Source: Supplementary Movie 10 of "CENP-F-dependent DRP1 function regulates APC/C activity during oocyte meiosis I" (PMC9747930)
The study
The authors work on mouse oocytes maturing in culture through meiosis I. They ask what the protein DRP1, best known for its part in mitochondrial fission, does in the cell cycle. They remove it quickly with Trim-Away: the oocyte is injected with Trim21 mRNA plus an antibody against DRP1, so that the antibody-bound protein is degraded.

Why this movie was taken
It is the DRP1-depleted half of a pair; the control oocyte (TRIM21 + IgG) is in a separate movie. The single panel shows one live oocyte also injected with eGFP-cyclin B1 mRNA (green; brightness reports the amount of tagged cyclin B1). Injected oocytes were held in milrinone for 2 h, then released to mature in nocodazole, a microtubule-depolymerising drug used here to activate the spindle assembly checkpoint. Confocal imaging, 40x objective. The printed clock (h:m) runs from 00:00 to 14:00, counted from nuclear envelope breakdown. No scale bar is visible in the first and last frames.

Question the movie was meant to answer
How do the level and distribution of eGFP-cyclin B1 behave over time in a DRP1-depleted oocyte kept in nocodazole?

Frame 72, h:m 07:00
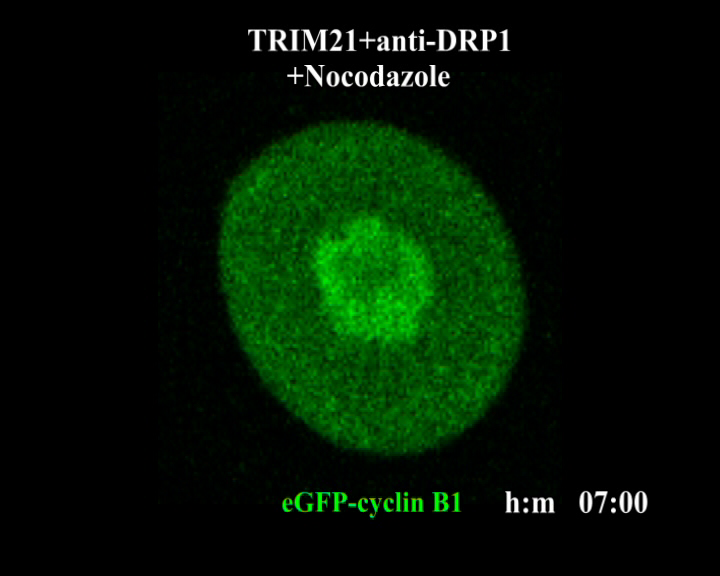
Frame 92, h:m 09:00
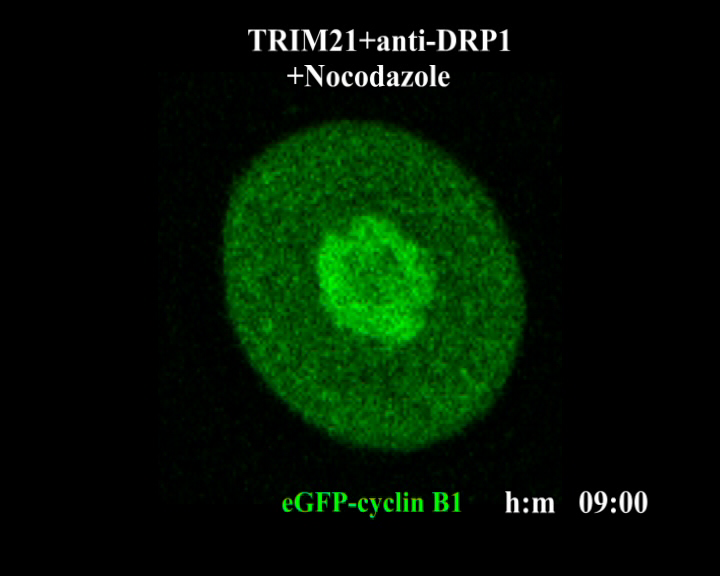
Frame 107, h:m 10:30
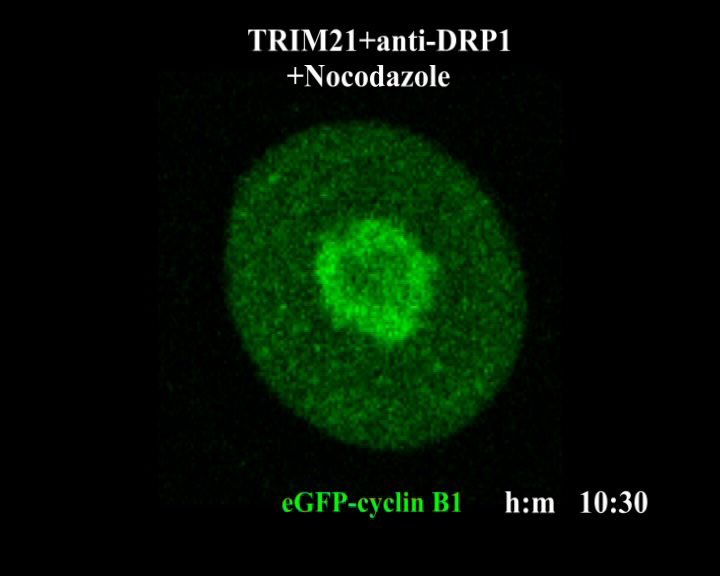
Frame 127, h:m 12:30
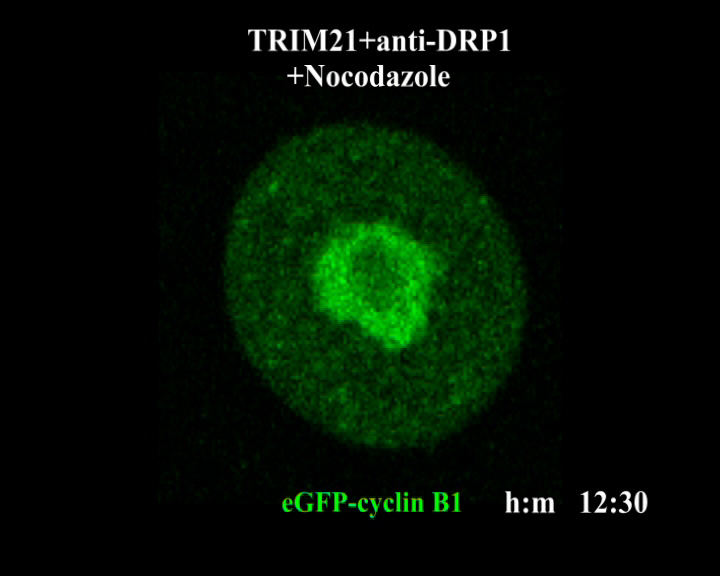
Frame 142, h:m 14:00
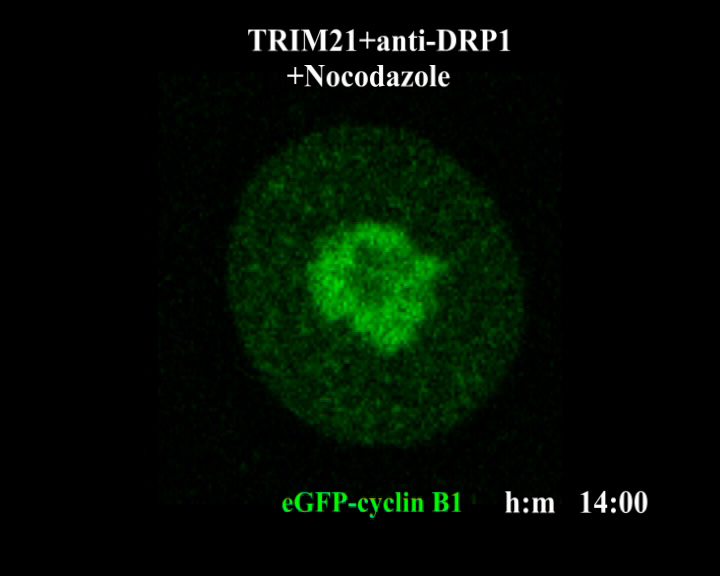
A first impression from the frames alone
A central cyclin B1 pool peaks later than the soluble pool and largely survives its destruction. Seen: the ring is still bright at 9.5 h, after the cytoplasm has peaked, and loses only about a quarter while the cytoplasm loses more than 60%. Established: freely diffusing protein would equilibrate within minutes, and uniform bleaching would not change the ratio this way. Inference: the ring holds cyclin B1 that exchanges slowly, is shielded from APC/C or the proteasome, or is trapped in a densifying scaffold. If it is bound to active CDK1, the cell could be close to exit in the bulk cytoplasm while the region around the former nucleus stays M-phase-like. My notes record a similar lasting patch in an IgG oocyte without nocodazole, so retention need not be caused by DRP1 loss.

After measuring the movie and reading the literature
Cyclin near chromosomes survives while surrounding cyclin disappears
In four of four filmed mouse eggs that lost much of their tagged cell-cycle protein cyclin B1, a portion in the middle of the egg stayed bright while the rest faded, including two eggs that still had DRP1; whether it is bound, protected or newly made there was not tested.

What is missing first: no FRAP, free eGFP, uninjected oocyte or organelle co-label exists here, so binding, exchange and protection are inferred, and each movie is one oocyte.

A maturing mouse oocyte leaves meiosis I by destroying cyclin B1. In this DRP1-depleted oocyte in nocodazole, eGFP-cyclin B1 is brightest in a central ring where the nucleus was. The reader's numbers hold: outer cytoplasm peaks at 8.0 h and loses 61%; the ring peaks at 9.5 h and loses 22%. Saturation is negligible and the central area constant.

The 'late peak' is a sum of two things. Ring minus cytoplasm climbs from 74 at 8 h to 104 at 13.5 h, dipping to 96 in the last, generally dimmer point; with only 60% of the cytoplasmic signal in the ring it plateaus. The simplest account is a soluble pool that is destroyed plus a central pool with little net loss. Pure partitioning fits poorly (rmse 25.6 against 4.9). Turnover over hours is not excluded: a constrained exchange model gave half-times of 4 to 15 h, with worse fits.

DRP1 loss is not needed. In 3 of 3 other cyclin B1 movies with a decline the central excess persists or rises: IgG 41 to 62, Fig 6d control 56 to 75, and weakly anti-DRP1 without nocodazole, 29 to 37. In the two controls it later shrinks, 82 to 74 and 91 to 63, so it is not permanent. The IgG oocyte in nocodazole never declines and saturates, so it cannot test retention; its cyclin sits in islands. Securin, in one oocyte with smoother optics, falls with a constant spatial ratio.

What holds the cyclin is open. ER rings the chromosomes in this paper's images, ER-like vesicles and mitochondria encircle the spindle, and a perispindular translation zone overlaps ER. Slow-exchanging, perhaps locally made cyclin is my leading reading; fusion aggregation and autofluorescence remain. APC/C shielding and local CDK1 activity are untested; both controls with the patch divide.

The source shows the ring in Fig 5l and similar patches in 5d, 5h and 6d, but plots one intensity per oocyte and, in the passages read, does not describe the pool. In this oocyte soluble loss is 61% against 51% overall, so the pool blunts the readout; it may contribute to the contrast with securin, though securin also turns earlier.

Nearest known: perispindle cyclin B1 in pig oocytes, which became uniform without microtubules, and ordered destruction of two cyclin pools in mouse, without a visible localisation difference. Somatic work favours destruction at chromosomes. What is left is the live spatial time course: a new case of a known kind.

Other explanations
(1) Local synthesis outpacing destruction. For: perispindular translation, excess rises before and during the decline. Against: still needs slow escape to hold a 4-fold contrast for hours. ~20% as main cause.
(2) Aggregated, misfolded or cleaved eGFP fusion, or overexpression artefact. For: reporter from injected mRNA; excess rises nearly throughout in the main movie. Against: similar place in two normally dividing controls, where it later shrinks. ~15%.
(3) Organelle autofluorescence. For: organelle-like pattern, no uninjected control. Against: ~4.5-fold growth over 14 h. ~7%.
(4) Focus, bleaching, compaction or display. Bleaching or gain would scale both regions together; area constant; saturation negligible. A focus change in the last frame is possible. ~3%.
(5) DRP1-specific effect: rejected for retention itself, 2 of 2 non-depleted oocytes show it. Whether the compact ring (versus islands) in nocodazole is DRP1-specific cannot be told from 1 oocyte each.
(6) Locally kept CDK1 activity: untested; 2 of 2 controls with the patch divide, so the patch does not by itself block division.

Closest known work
Nearest: PMC3953396 (opened, passages): porcine mature oocytes, endogenous cyclin B1 accumulates around the spindle with little in cytoplasm; demecolcine makes it uniform. Same: perispindle cyclin. Differs: fixed, meiosis II, and uniform rather than central without microtubules, which counts against a general microtubule-independent pool.
PMC6416240 (opened, passages): mouse oocytes destroy non-CDK1-bound before CDK1-bound cyclin B1. Same: ordered loss of two pools. Differs: not spatial; constructs with different timing showed no discernible localisation difference through the spindle, which counts against location explaining timing.
PMC4317492 (opened): perispindular translation zone overlapping ER; no cyclin persistence.
PMC6959240 (opened): ER-like vesicles and mitochondria around the MI spindle; no cyclin.
PMC11445581 (opened): in somatic mitosis chromosomes speed cyclin B1 destruction, roughly the opposite spatial order.
PMC3220673 (opened): oocyte halves with chromosomes lose cyclin B1-GFP 2-3 h later than cytoplasmic halves; between halves, via SAC.
A Marangos and Carroll paper on cyclin B1 distribution in mouse meiosis I is recalled only and not found by search; it may already describe perispindle cyclin.
Left as new: the live time course in which the central excess does not fall while bulk cyclin is destroyed.

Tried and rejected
Pure partitioning into the ring: rmse 25.6 against 4.9 for an additive rising pool. 'Ring peaks later' as a separate clock: vanishes after subtracting cytoplasm. Compaction: area constant. Saturation and background: negligible. DRP1 dependence: fails in 2 of 2 non-depleted oocytes. Late IgG + nocodazole ratios: discarded for saturation. Noise: shuffled-pixel spread 3-7 grey levels versus excesses of 21-91 in the comparison cyclin movies. Automatic masks at 12.5-14 h: failed, replaced by fixed annulus. My earlier wordings 'exempt from APC/C' and 'independent of microtubules' are withdrawn: the first is untested, the second rests on one oocyte.

